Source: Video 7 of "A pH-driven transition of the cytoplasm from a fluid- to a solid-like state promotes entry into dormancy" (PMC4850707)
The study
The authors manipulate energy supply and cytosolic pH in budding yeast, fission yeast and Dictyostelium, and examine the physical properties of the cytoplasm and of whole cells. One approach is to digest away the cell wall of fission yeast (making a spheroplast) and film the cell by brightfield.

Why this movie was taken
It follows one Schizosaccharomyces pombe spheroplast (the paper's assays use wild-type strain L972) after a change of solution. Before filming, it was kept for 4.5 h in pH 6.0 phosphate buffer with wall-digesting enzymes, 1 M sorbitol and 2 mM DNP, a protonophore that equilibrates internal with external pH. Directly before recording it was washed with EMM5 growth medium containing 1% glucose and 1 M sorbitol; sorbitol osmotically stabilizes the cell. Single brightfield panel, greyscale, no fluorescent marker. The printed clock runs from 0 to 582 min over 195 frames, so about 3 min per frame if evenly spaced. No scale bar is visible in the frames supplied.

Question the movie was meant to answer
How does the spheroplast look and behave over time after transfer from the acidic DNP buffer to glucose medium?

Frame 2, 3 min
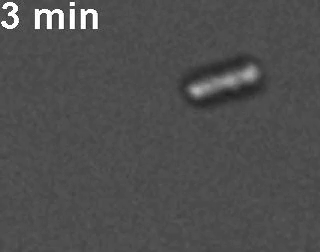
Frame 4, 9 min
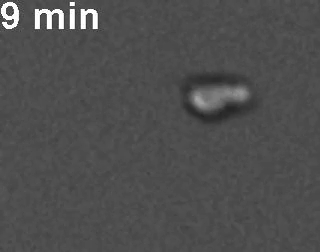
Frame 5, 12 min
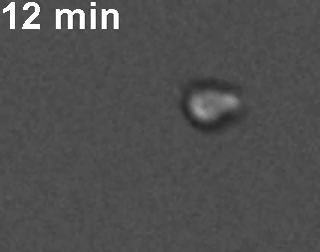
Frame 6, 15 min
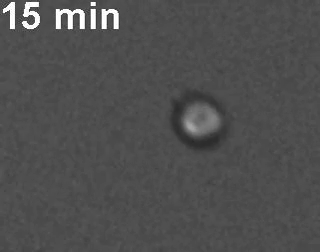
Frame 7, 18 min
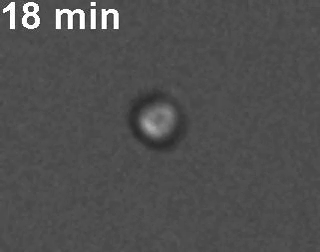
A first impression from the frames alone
The rod yields as two domains: one half rounds while the other keeps its cylindrical width. Seen: at 9 min one half is swollen toward one flank while the other is still a straight narrow cylinder. At 12 min the narrow part is shorter but about as thick, and it merges by 15 min. Established: a uniformly softening liquid cylinder should round from both ends, because both caps have equal curvature. Inference: either softening spreads from one end (uneven pH or ATP recovery, a local gap in a condensed cytoplasm), or a wall remnant sheathes one end. Shortening at constant width looks more like material feeding out of a sleeve, or solid being converted at a boundary, than gradual uniform thinning. A moving solid-to-fluid boundary inside one small cell would be surprising, because protons and ATP should equilibrate across it in seconds. A structural rather than purely chemical limit is therefore worth testing.

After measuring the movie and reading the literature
Rod-shaped yeast rounds from one end first
In one acid-treated, wall-digested fission yeast rod returned to sugar medium, one half ballooned while the other stayed about as wide as before and shortened into the ball, a shape also seen in 20 of 62 tracked untreated control cells that rounded while their wall was being digested.

The cause is untested, and I say so first. Deciding it needs a wall stain and a mobility or pH reading in refed rods at seconds per frame; none exists for this cell.

What is seen is real, in one cell. Returned to glucose, a rod about 14-15 px wide swells in its left half to 22 px by 9 min and 26 px by 12 min. The right half stays at 15-16 px while the cell shortens from 71 to 59 to 50 px. By 15 min it is nearly round. No splice or brightness change accounts for it.

The reader argued that a uniformly softening cell should round from both ends. The paper's own control shows that one-ended rounding needs no imposed solid state. In Video 4, in glucose, 42 of 62 tracked rounding cells pass through an end-width ratio above 1.3 and 14 reach 1.71, this cell's value. The full pattern, narrow end within 10% of its starting width, wide end swollen and cell shortened, appears in 20 of 62. It is not universal: among the 42, the narrow end thinned in 13 and widened in 6. In the energy-depleted panel 0 of 31 tracks rounded, though only 6 lasted the whole window. Video 5 could not be counted. Those control cells still have wall under digestion, so they show the shape is ordinary during wall loss, not how a wall-free rod should behave.

Two explanations are nearly tied. A remnant sleeve fits the fixed width and the sheaths of Video 6. Against it, I find no freed sleeve, though the test could not see beside the cell; other cells show no calcofluor wall peaks; and the enzymes act within about 15 min at pH 6.0, while this cell had 4.5 h. Plain mechanics of a wall-free tube, in which a slightly wider half takes over, needs no remnant but does not simply explain the unthinned neck. A softening front inside the cell is less likely, since nothing measured points to it specifically.

The paper prints the 9 and 12 min frames, but the passages read report only rounding. The nearest work opened, PMC6857596, describes fluid protoplasts squeezing out of the wall, and partly emerged ones rounding only where free. What remains new is small: the same kind of shape, measured, in one acid rod after refeeding and enzyme washout.

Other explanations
1) Wall-free mechanics with no internal boundary, about 40%: once one half is slightly wider (frame 3), the lower-pressure half fills from the narrower one, or an elastic cortex gives a single bulge beside an unbulged tube. For: needs no remnant; fits the missing sleeve, the calcofluor scans and the enzyme activity. Against: simple surface tension should also thin or bead the neck, which did not happen here. Cannot be separated from the sleeve at 3 min per frame. 2) A moving solid-to-fluid boundary, about 13%: fits the near-constant neck. Against: the same shape occurs in 20 of 62 control tracks with no imposed solidification, so it is not diagnostic; protons and ATP should equilibrate across a cell in seconds (established knowledge). 3) Tilt, focus or projection, about 4%: the left half gains 12.7 px at a fixed threshold, against a 4 px spread between thresholds, and the shape evolves steadily.

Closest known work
Nearest: PMC6857596 (opened by passages). Same: fluid fission yeast cells squeeze through a small wall opening and round; energy-depleted protoplasts that did not fully exit the wall had only the emerged part rounded; solid cells slip out as cylinders. Differs: digestion during depletion, starvation or growth, not refeeding of a DNP rod after enzyme washout; no half-width measurement in the passages read. Left as new: one refed acid rod rounding one half first, with widths measured. PMC3240611 (opened by passages): round spheroplasts and regrowth; no one-ended rounding in those passages. PMC10274794 (opened by passages): protoplasts as osmometers; none there either. PMC3892166 (not opened, abstract opening only): a wall mutant makes turgor-driven protrusions.

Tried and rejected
Halo 'horns' beyond the tip as a sleeve: rejected as shading. First ghost search had a contaminated Video 6 noise box; replaced by a block test that finds Video 6 sheaths. Apparent core volume rose from about 10,500 to 19,000 cubic px, frames 1-6: threshold and contrast dependent, so neither claimed nor excluded; swelling would favour rival 1. First Video 4 list (49 tracks) included an edge-affected track; replaced by 62 tracks. Of 122 rod tracks only 62 were followed to rounding; dividing or touching cells may remain. The Video 4 ratios are peaks over time, which favours asymmetry; taken at an aspect ratio near 0.5, 28 of 62 exceed 1.3 and 10 of 62 reach 1.71. Of the 22 most asymmetric tracks listed in a check, about half thinned. Video 5 counts failed: few cells segmented and early rods not separated from late spheres. My first draft said 15 tracks reach 1.71 and that 'many' keep their width; the counts are 14 and 23 of 42 within 10%. Searches for a softening front or single-bulge mechanics found nothing direct.

